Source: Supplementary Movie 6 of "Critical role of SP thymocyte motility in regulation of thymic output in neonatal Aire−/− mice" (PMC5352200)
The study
The authors compare Aire-/- and Aire+/+ mice of different ages, asking how T cells leave the thymus and what chemokine and S1P1 signals do in it.

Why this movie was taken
It is part of a CCL19 add-back test. Sorted wild-type CD4 single-positive thymocytes were labelled with CFSE (green), incubated with 200 ng/ml CCL19 for 2 minutes, loaded onto a thymic slice from a 2-week-old Aire+/+ mouse and left 3 h to enter. Blood vessels are labelled with Dylight594 lectin (red). Single panel, medulla, two-photon imaging 50-80 µm below the cut surface; stacks of 13-17 planes, 2.5 µm apart, every 20 s, shown as volume renderings. No clock is printed; real time per movie frame is unsure. Scale bar 80 µm. The last frame has a bluish tint and dashed border, probably a software artefact.

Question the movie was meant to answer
How do CCL19-treated CD4 single-positive thymocytes move in the medulla of this slice, and how fast and far?

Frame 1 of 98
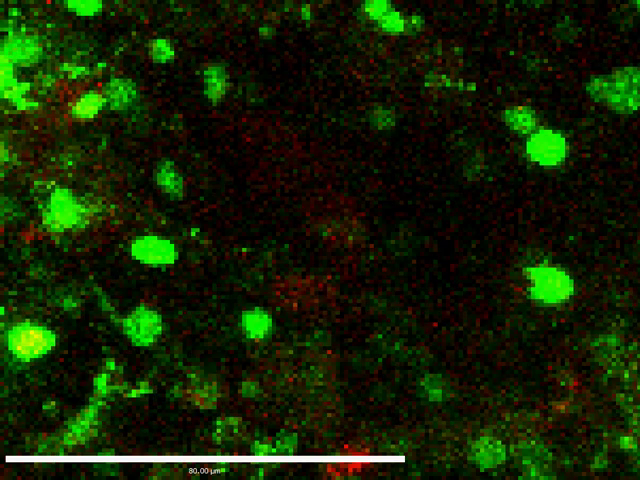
The labelled cells are mature CD4 single-positive thymocytes that have settled among the stroma of the thymic medulla. In other work, medullary epithelial cells make the CCR7 ligands CCL19 and CCL21 [PMC10325719]; CCL21 is the one needed to draw positively selected thymocytes inward, since loss of CCL19 alone leaves that migration intact [PMC12717634]. Mature CD4 cells still chemotax strongly to CCL19 in a dish [PMC10325719]. In the medulla thymocytes crawl by actin-driven amoeboid motility, scanning epithelial and dendritic cells for self-antigen, and as they mature they upregulate S1P1, which guides them out through perivascular spaces into blood. Here the cells met CCL19 for two minutes before entering the slice. That pulse could prime motility through CCR7, or blunt later chemokine sensing by desensitising the receptor; one condition alone cannot separate these.

At the start, CFSE marks mostly separate thymocytes about 6–9 µm across, with a denser bright mass in the upper left corner. Some are round, others oval or drawn to one side, so a few may already be polarised, though shape alone cannot prove movement. Dimmer cells may carry less dye or lie deeper. One bright thymocyte at the lower left edge also carries strong lectin-channel signal, unlike its neighbours. The branched, CFSE-channel structure nearby is unlike a thymocyte, and is perhaps a stromal or dendritic cell that took up dye, or autofluorescence. Lectin gives only weak patches, with no continuous vessel, so most thymocytes here cannot be placed against an exit route.

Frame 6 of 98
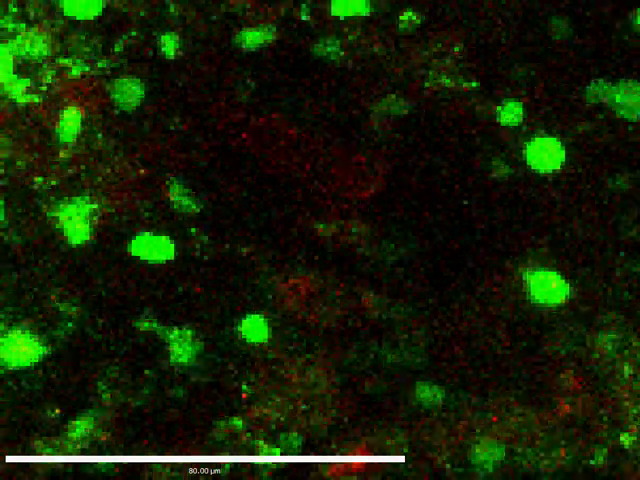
The CCL19-exposed thymocytes now split into crawlers and near-stationary cells within the same patch of medulla. One crawler at lower left moves about 9 µm, led by its body and trailing a thin tail that is drawn in behind it. This is amoeboid polarity, probably with actin pushing the front and myosin contracting a uropod. A second, near the top, elongates along its path and covers about 12 µm. If frames are 20 s apart, both average roughly 5–7 µm/min, but in different directions, so no shared cue is evident.

Several of the brightest round or oval cells shift only 1–2 µm, so the crawlers are not simply carried by tissue drift. These cells may be held on stroma, resting or damaged. Near the left edge, another cell reshapes its protrusions but advances only about 4 µm, so protrusion alone does not ensure travel.

The branched structure keeps its stem while its upper arms dim to less than half, and the lectin-positive thymocyte beside it loses over half its lectin-channel signal in the same frames. Tissue at this edge is probably shifting slightly out of the imaged depth, which leaves fixed stroma or autofluorescence open for the branched structure.

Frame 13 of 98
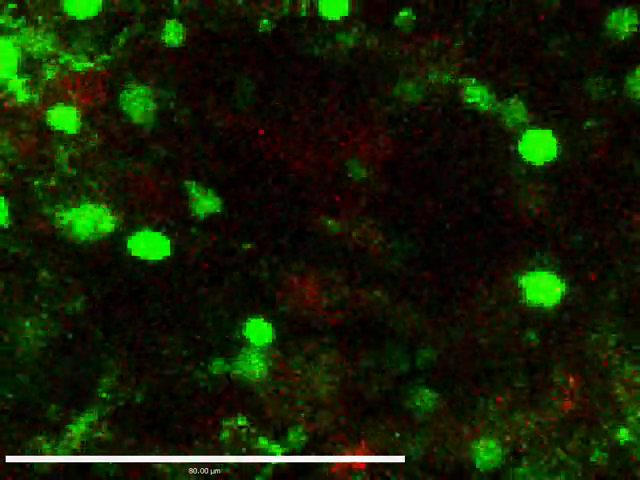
The motile CD4 thymocytes keep exploring the medulla individually, and one abandons its course, suggesting repeated choice of direction rather than a steady run toward an exit. The lower-left crawler covers about 14 µm, still trailing a tail, and reaches a near-stationary round thymocyte. At 20 s per frame that is about 6 µm/min, close to its earlier pace. Whether the two truly touch is unclear, because the rendering collapses depth.

Near the left-hand oval cell, another thymocyte travels about 14 µm in four frames, then doubles back about 9 µm in three, or roughly 9–10 µm/min each way. Its front and rear have probably swapped through redirected actin and myosin activity, perhaps after meeting a stromal obstacle.

The top crawler moves about 10 µm in three frames and then fades, probably by leaving the imaged depth. The bright thymocyte at the lower left edge loses the last of its lectin-channel signal, shrinks, and then drops out of view between frames 12 and 13. The nearby branched structure's arms fade over the same period, so a local change of depth is likelier than rupture, though rupture is not excluded. Most other bright round cells remain parked.

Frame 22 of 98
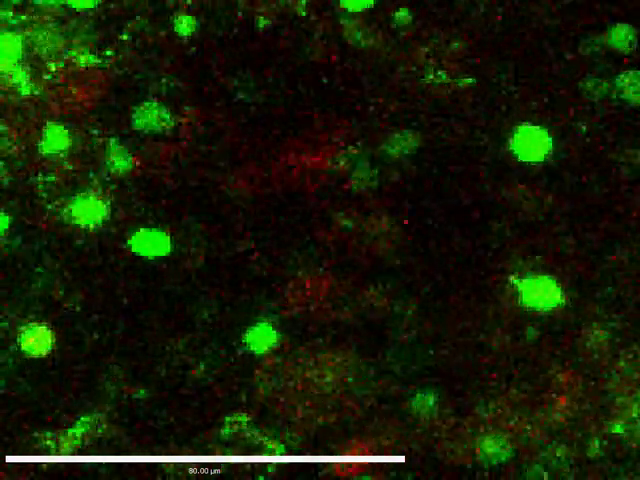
The crawling thymocytes navigate by brief encounters and sharp turns, with no shared direction. The thymocyte that had doubled back keeps to its return course, covering about 11 µm at a modest pace up to the parked oval cell. It then swings away and stretches thin as it passes between that cell and its protrusive neighbour, running about 13 µm in three frames. At 20 s per frame, its speed rises from roughly 5–6 to 13 µm/min, which suggests a pause to repolarise followed by a burst, with stroma or neighbours steering it.

Another thymocyte leaves the side of the upper right-hand parked round cell and crosses toward the centre, about 18 µm net over this interval (roughly 7 µm/min). It dims on the way and makes one step of about 8 µm while faint, so its identity is probable rather than certain.

The lower crawler slides around the round thymocyte and is lost within about six frames, while that cell barely moves; the encounter therefore looks like a pass rather than a stable contact. At lower left a round thymocyte brightens from frame 17 within about 2 µm of where the bright cell vanished, and by frame 22 it too carries lectin-channel signal. It may be the same cell back in the imaged depth, or one lying beneath it. The protrusive left-hand cell keeps reshaping yet gains only about 2 µm, again separating protrusion from traction.

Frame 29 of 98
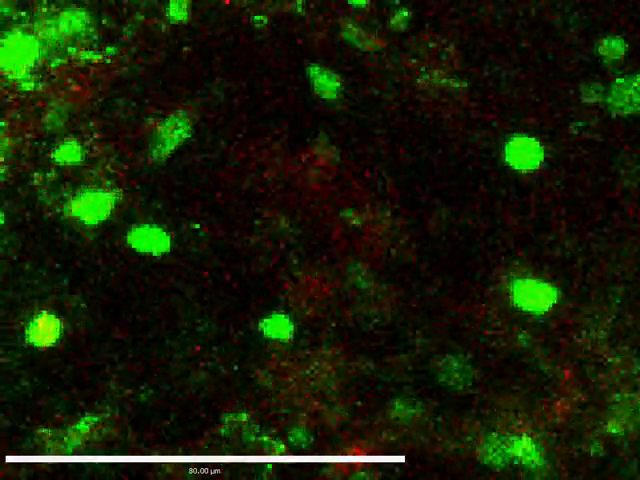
The medulla keeps supporting fast, separate thymocyte journeys while most bright cells stay nearly parked. A dim central thymocyte crosses above its neighbour, turns sharply toward the upper edge and stretches thin before shortening again, covering about 21 µm of path. At 20 s per frame that is roughly 9 µm/min, similar to the earlier crawlers. It brightens as it goes, so it is probably also changing depth.

The crawler that had squeezed between the left-hand cells, probably the same one, turns left toward another thymocyte, slows beside it and fades within three frames; it may have moved out of depth, so a stable contact is not shown. At lower right, a newly arrived cell comes alongside another and stays there, though true touching is uncertain.

A round thymocyte at upper left shifts about 5 µm and becomes elongated, suggesting that a slow cell can polarise. The protrusive cell extends and withdraws a lobe with almost no travel, again consistent with poor traction or tethering.

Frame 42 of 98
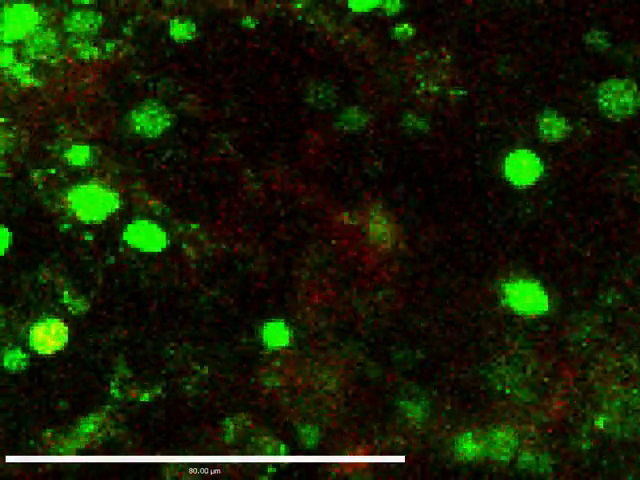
The medullary thymocytes still move as individuals, and polarity proves reversible. The central crawler covers about 8 µm in two frames (roughly 12 µm/min at 20 s per frame), then slows to about 5 µm/min and leaves across the upper edge by frame 37. Since frame 22 it has gone about 36 µm in a nearly straight line in under five minutes, so at least one thymocyte holds a direction over several cell lengths.

The elongated upper-left cell becomes round within four frames and then retraces its path, finishing about where it was at frame 22. Its earlier advance was therefore an out-and-back excursion of about 5 µm, probably because it lost its sustained actin-led front.

At right, a thymocyte emerges beside a larger cell by frame 38 and heads toward a parked round cell, covering about 10 µm in four frames. It is probably a neighbour leaving overlap or arriving from depth, rather than a division product.

The lower-left round cell keeps its lectin-channel signal as well as CFSE, while other bright cells show almost none. Lectin binding to a damaged cell could explain both that and its immobility, though vessel overlap is possible. The protrusive cell again reshapes without travelling.

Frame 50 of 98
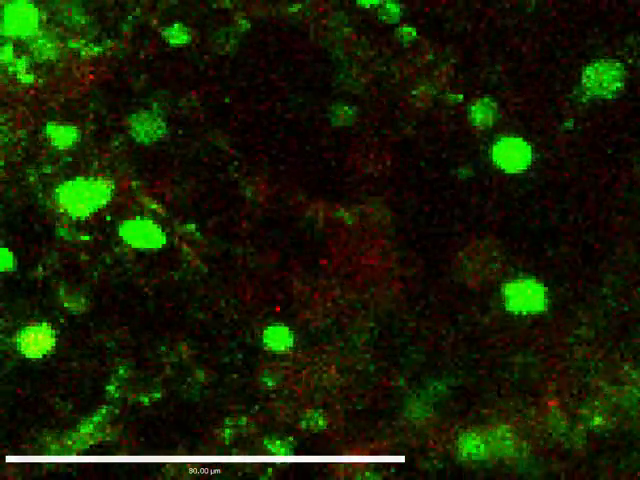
The CD4 thymocytes still make brief passing encounters, not lasting partnerships. The right-hand crawler turns down toward the parked round thymocyte, abuts or overlaps it in projection for about five frames and slows, then separates on the far side at renewed speed. Its path is about 20 µm but its displacement only 14 µm; at 20 s per frame it averages 7–8 µm/min. The parked cell shifts about 3 µm and stays round, so capture is not evident. They may have touched, or passed at different depths.

The small thymocyte above the protrusive cell elongates and advances about 5 µm, so a slow cell can still repolarise, while the protrusive cell reshapes almost in place. The lectin-positive thymocyte moves about 3 µm and keeps its lectin signal, weakening the vessel-overlap explanation and leaving lectin binding or uptake more likely.

The branched structure's upper arms brighten again around an unchanged stem, as expected if the tissue at that edge is settling back into the imaged depth.

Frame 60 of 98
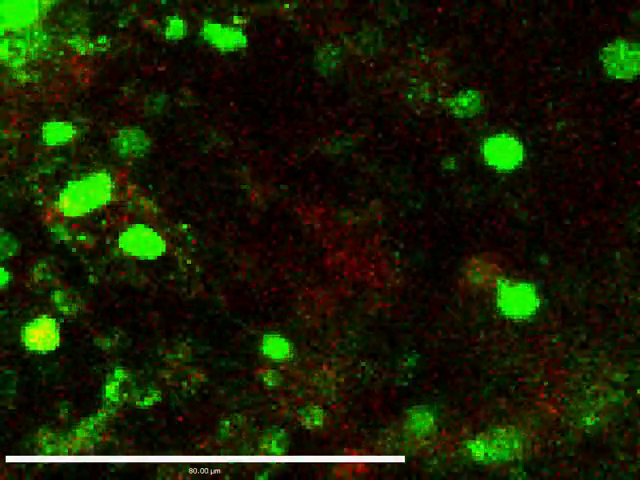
A crawler now becomes a parked cell, showing that the two behaviours are states rather than fixed types. The right-hand thymocyte that had just passed the parked round cell slows to about 1–2 µm/min, rounds up and settles beside a beaded CFSE-channel streak, perhaps stroma. What stopped it is not shown.

Other crawlers keep making independent excursions. The dim thymocyte at upper right advances about 7 µm in three frames (roughly 7 µm/min at 20 s per frame), then leaves the field. A similar cell reappears there by frame 58; it could be the same thymocyte after a reversal, or another. A faint central thymocyte stretches and shifts about 12 µm toward the upper edge, then pauses. An elongated bright thymocyte appears at the top by frame 59, showing that new crawlers still enter the imaged volume.

Lectin-channel signal grows beside the protrusive cell and in the gap between it and the oval cell, so a vessel or lectin-binding stroma may be coming into the imaged depth there; the protrusive cell still reshapes almost in place. At right, a diffuse object with signal in both channels and the lower parked thymocyte draw together, from about 11 to 9 µm between centres. Each contributes about 2 µm, so this is not clearly a cell seeking out the thymocyte, and engulfment is not shown.

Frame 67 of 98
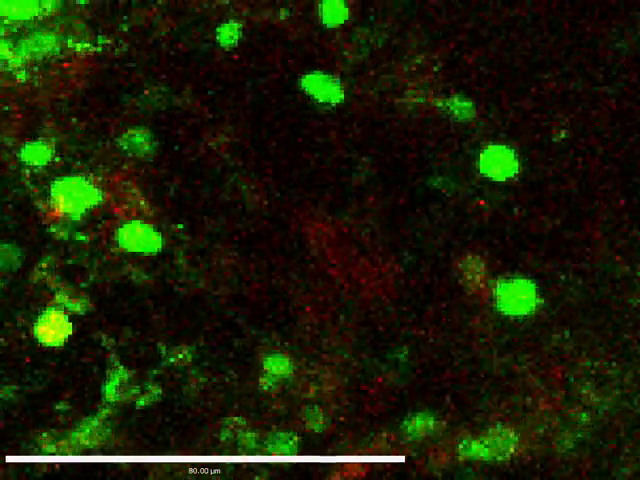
The bright thymocyte that entered at the top shows that medullary crawling comes in bursts. It advances only about 7 µm over three frames, then stretches with a thin tail behind it and covers about 14 µm in the next three, before nearly stopping as a compact oval. At 20 s per frame, its pace rises from roughly 7 to 14 µm/min. The tail's withdrawal fits myosin-driven uropod retraction, probably after the front gripped or squeezed through stroma.

A smaller thymocyte draws alongside it early, moves about 10 µm in all, then slows as the faster cell leaves. They could share a short stromal path, but other cells do not follow: the upper-right thymocyte retreats from the field, while the small one above the protrusive cell moves about 6 µm toward the left edge.

The mixed-signal object pulls slightly away from the parked thymocyte, which stays whole, so there is no sign of engulfment. The protrusive cell still reshapes with about 2 µm of travel.

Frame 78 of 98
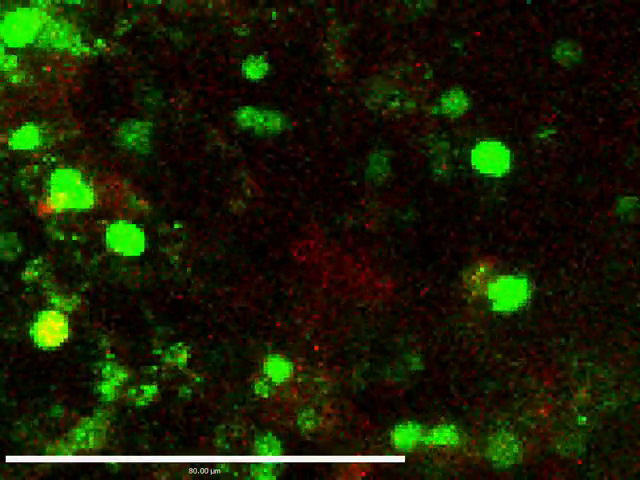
The bright oval thymocyte that had stalled near the top restarts, repolarises and reverses, again fitting stop-and-go search rather than travel toward an exit. It creeps about 5 µm toward the right-hand cells by frame 71, then turns back, covering about 7 µm in the next three frames and 10 µm in two more. At 20 s per frame, its pace rises from about 4 to 7 and then 15 µm/min. It becomes tapered behind, consistent with a new uropod at its former front, then dims and almost stops, probably by reaching the edge of the imaged depth.

Another thymocyte comes in from the top edge, lingers about 9–11 µm (centre to centre) from the small one for some five frames, then leaves alone, so no partnership forms. At lower right, one of the paired cells appears to leave its partner and settles against the next thymocyte, so the earlier adjacency was temporary.

The mixed-signal object abuts the parked thymocyte again, which stays intact. The thymocyte itself creeps about 2 µm toward the object, so contact need not mean the object came to it; a scanning stromal or phagocytic cell remains possible. Lectin-channel signal is now strong against one side of the protrusive cell, which still goes nowhere and may lie against a vessel or lectin-binding stroma.

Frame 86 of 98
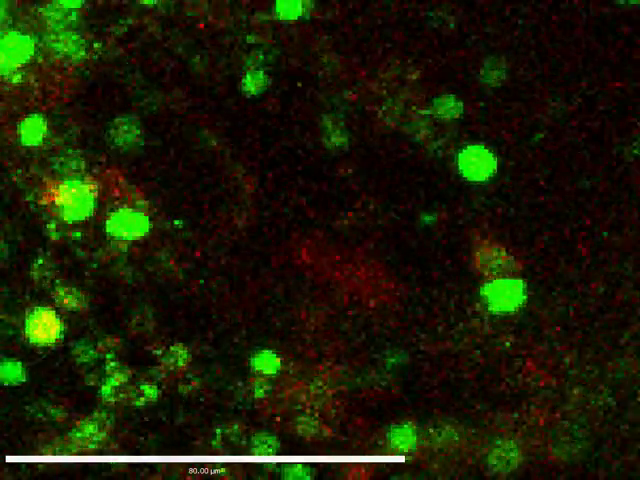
The medullary thymocytes keep using burst-and-pause motility, and the crawler that had stalled near the top, probably the same cell, brightens again, so its earlier dimming was likely a change of depth. It barely moves at first, then covers about 8 µm in two frames (roughly 12 µm/min at 20 s per frame), pauses and elongates. It turns back past the small round thymocyte, overlapping it in projection by frame 85, and is lost one frame later. The round cell shifts only about 3 µm, again fitting a pass rather than capture. The faint central thymocyte also speeds up, from about 2–3 to 7 µm/min.

The protrusive thymocyte rounds up by frame 81, probably losing its actin-driven lobes, still with little travel; from frame 83 a dimmer CFSE-bearing body, perhaps another cell, lies against its upper side. The long-parked oval thymocyte also rounds up and then lengthens along a new axis by frame 86, so parked cells can remodel without leaving. The mixed-signal object slides up to about 5 µm along one side of the parked thymocyte while staying adjacent, as a stromal or phagocytic cell might while probing its surface; the thymocyte remains whole. At lower right, the recently resettled cell fades, probably leaving the imaged depth.

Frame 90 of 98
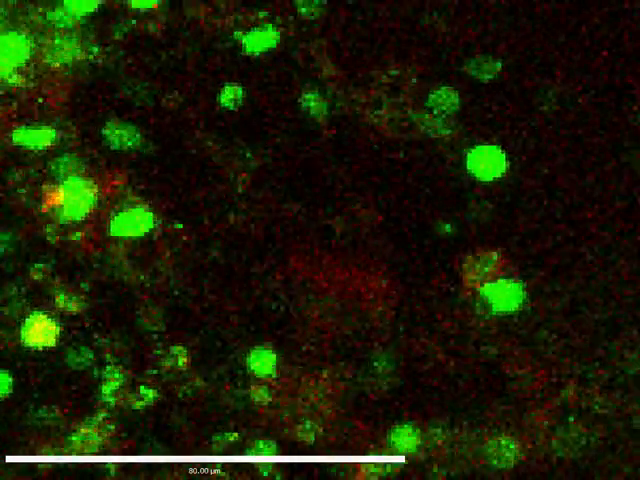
The medullary thymocytes continue their unsynchronised bursts and pauses, with polarity switching on and off even in cells that barely travel. A bright thymocyte coming in from the top edge elongates and covers about 10 µm in three frames (roughly 10 µm/min at 20 s per frame). It turns its long axis as it veers, then nearly stops. The small round thymocyte below it, once free of its overlap, leads away by about 6 µm, while the faint central cell keeps to its course at about 5 µm/min.

The small thymocyte near the left edge stretches to nearly twice as long as wide but its centre shifts only 1–2 µm, so it has probably polarised without gaining traction. The protrusive cell lengthens toward the dimmer body beside it in frames 88–89 and is compact again by 90, so its earlier rounding was probably a pause rather than lasting loss of actin activity, unless the two simply overlap. The mixed-signal object moves back about 4 µm toward its earlier side of the parked thymocyte, which remains whole and still. This to-and-fro fits probing or simple jostling beside the cell, not engulfment.

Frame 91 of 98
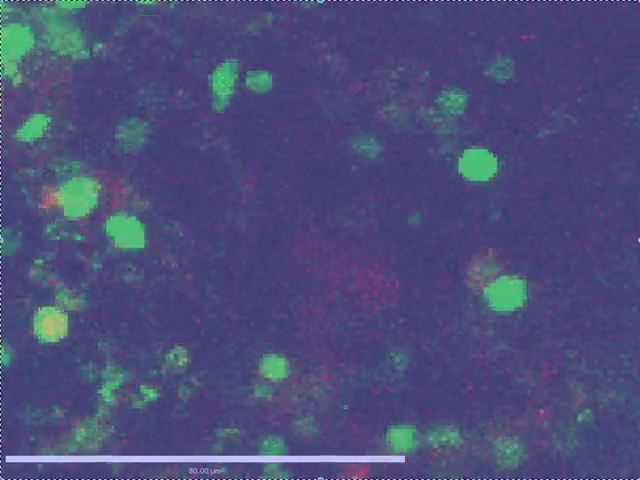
The thymocytes did nothing new in this step: the tinted, bordered frame shows frame 83 again. Every cell returns together to its place and shape of seven frames earlier. An elongated crawler again lies about 7 µm from the small round cell, the round cell is back by about its recent 6 µm of travel, and a lower-right thymocyte that had faded reappears beside its neighbour. Taken literally, the faint central cell would have jumped about 14 µm in one step (roughly 40 µm/min, several times its earlier pace), and the bright thymocyte near the top about 11 µm.

Parked cells differ from the frame before by only 2–3 µm, the lectin-positive thymocyte keeps its signal, and the thymocyte beside the mixed-signal object is whole, as they were at frame 83. The apparent jump is not cell movement and should be left out of speed and displacement estimates.

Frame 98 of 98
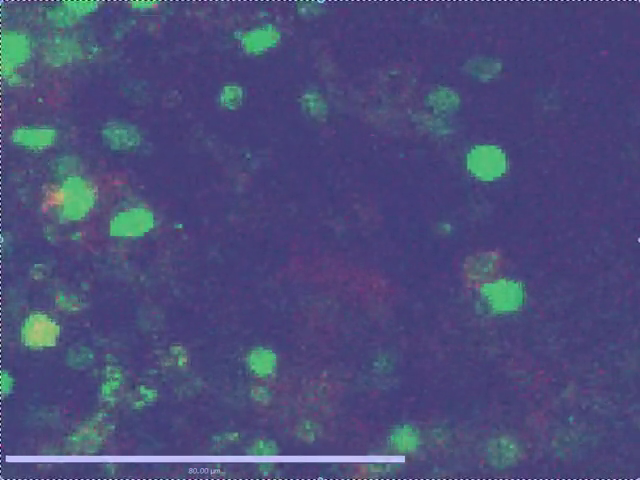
The thymocytes do nothing new here: the closing frames replay frames 83 to 90 one for one. The tapered crawler slides over the small round thymocyte and is gone as another bright cell comes in from the top edge, advances, turns its long axis and stalls. The round cell leads away by about 6 µm, the left-edge thymocyte stretches, and the protrusive cell lengthens and shortens. Independent cells would not repeat this choreography together, so the whole tinted run adds no new behaviour or speeds.

Over the movie, then, CCL19-treated thymocytes show unsynchronised bursts of about 5–15 µm/min at 20 s per frame. Most traced excursions cover 10–20 µm, but the two longest reach about 30–36 µm net in four to five minutes, one before leaving the field and one before turning back. Turns, pauses and at least one switch from crawling to parking occur beside many parked cells. This fits local search with occasional persistent runs, but cannot isolate CCL19's effect or show export.

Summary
Mature CD4 single-positive thymocytes crawl through the medulla by amoeboid motility. Elsewhere, CCR7 ligands, above all CCL21 [PMC12717634], guide their entry there, and S1P1 guides their exit into blood. Here, CFSE-labelled cells split early into crawlers and slow or parked cells (frames 1–6, about 0–2 min at an assumed 20 s per frame). Crawlers trailed tails, probably myosin-contracted uropods, and turned, reversed or squeezed past neighbours (frames 6–22, to about 7 min). Until frame 90 (about 30 min) they alternated bursts with pauses, took no shared direction and passed other cells without visibly lasting partnerships. One crawler ran about 36 µm nearly straight and left the field (frames 22–36); another passed a parked cell and then parked itself (frames 42–60). Some left or re-entered the imaged depth.

"Parked" cells were not fixed in the field. The two right-hand ones crept about 10–13 µm in parallel by frame 90, well under 1 µm/min, and dim background features on that side shifted the same way, while those at lower left stayed within about 2 µm. Much of this is therefore probably slice deformation. Frames 91–98 replay frames 83–90 and add nothing.

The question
Partly answered. The thymocytes mixed slow or parked cells with individual stop-and-go crawlers. At 20 s per frame, crawlers mostly made 4–15 µm/min, with sustained averages of about 6–9; post-selection thymocytes elsewhere reach 12–16 µm/min [PMC4528182]. Most traced excursions covered 10–20 µm, the longest about 30–36 µm net in four to five minutes (frames 22–36 and 59–71). Frames 6, 13 and 22 show crawling, reversal and squeezing; 42–50 a roughly 20 µm path giving only 14 µm displacement; 67–78 a stall and a reversal. Only about a quarter of traceable CFSE objects moved more than 6 µm net in any two minutes, a rough figure that misses faint, fast cells and includes some stroma. Distances are minimum estimates, since cells leave the volume and depth is collapsed. Speed depends on the unconfirmed frame interval. The supplement lists Movie 6 as CCL19-incubated cells in a 2-week-old Aire+/+ slice, which fits this file's place in the series. The untreated Aire+/+ companion movie also mixes parked and moving cells, but has far fewer cells and is one slice, so CCL19's effect cannot be judged. Export is not shown.

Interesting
1. Polarity without travel. The protrusive cell repeatedly extended and withdrew lobes with little net movement, and the left-edge cell elongated in place (frames 86–90). They may lack traction or be tethered; lectin-channel signal built up beside the protrusive cell from about frame 50, so it may lie against a vessel or lectin-binding stroma. Confident in the behaviour, unsure of cause. Test: image F-actin and myosin reporters while blocking integrins, with single-plane vessel views.

2. A lectin-positive thymocyte at lower left. Its lectin signal faded over frames 1–12, the cell vanished at frame 13, and a round lectin-positive cell appeared in the same place at frames 17–22 and kept its signal to frame 90. A nearby fixed structure's arms faded and later returned too, so a depth change is likely; whether it is one cell or two is unsure. It may be damaged and binding or taking up lectin. Test: a viability dye, single-plane spectra and a no-lectin control.

3. A mixed-signal object beside a parked thymocyte (visible from about frame 46). The object stayed within a few micrometres while the thymocyte crept about 4 µm toward it, so much of the approach was the thymocyte's own drift. The object then shifted up and back along its side (frames 82–90). It may be a macrophage or dendritic cell, though autofluorescence or depth overlap could mislead; the thymocyte stayed whole. Low confidence in identity. Test: CD11c or macrophage reporters, full three-dimensional stacks and an apoptosis marker.

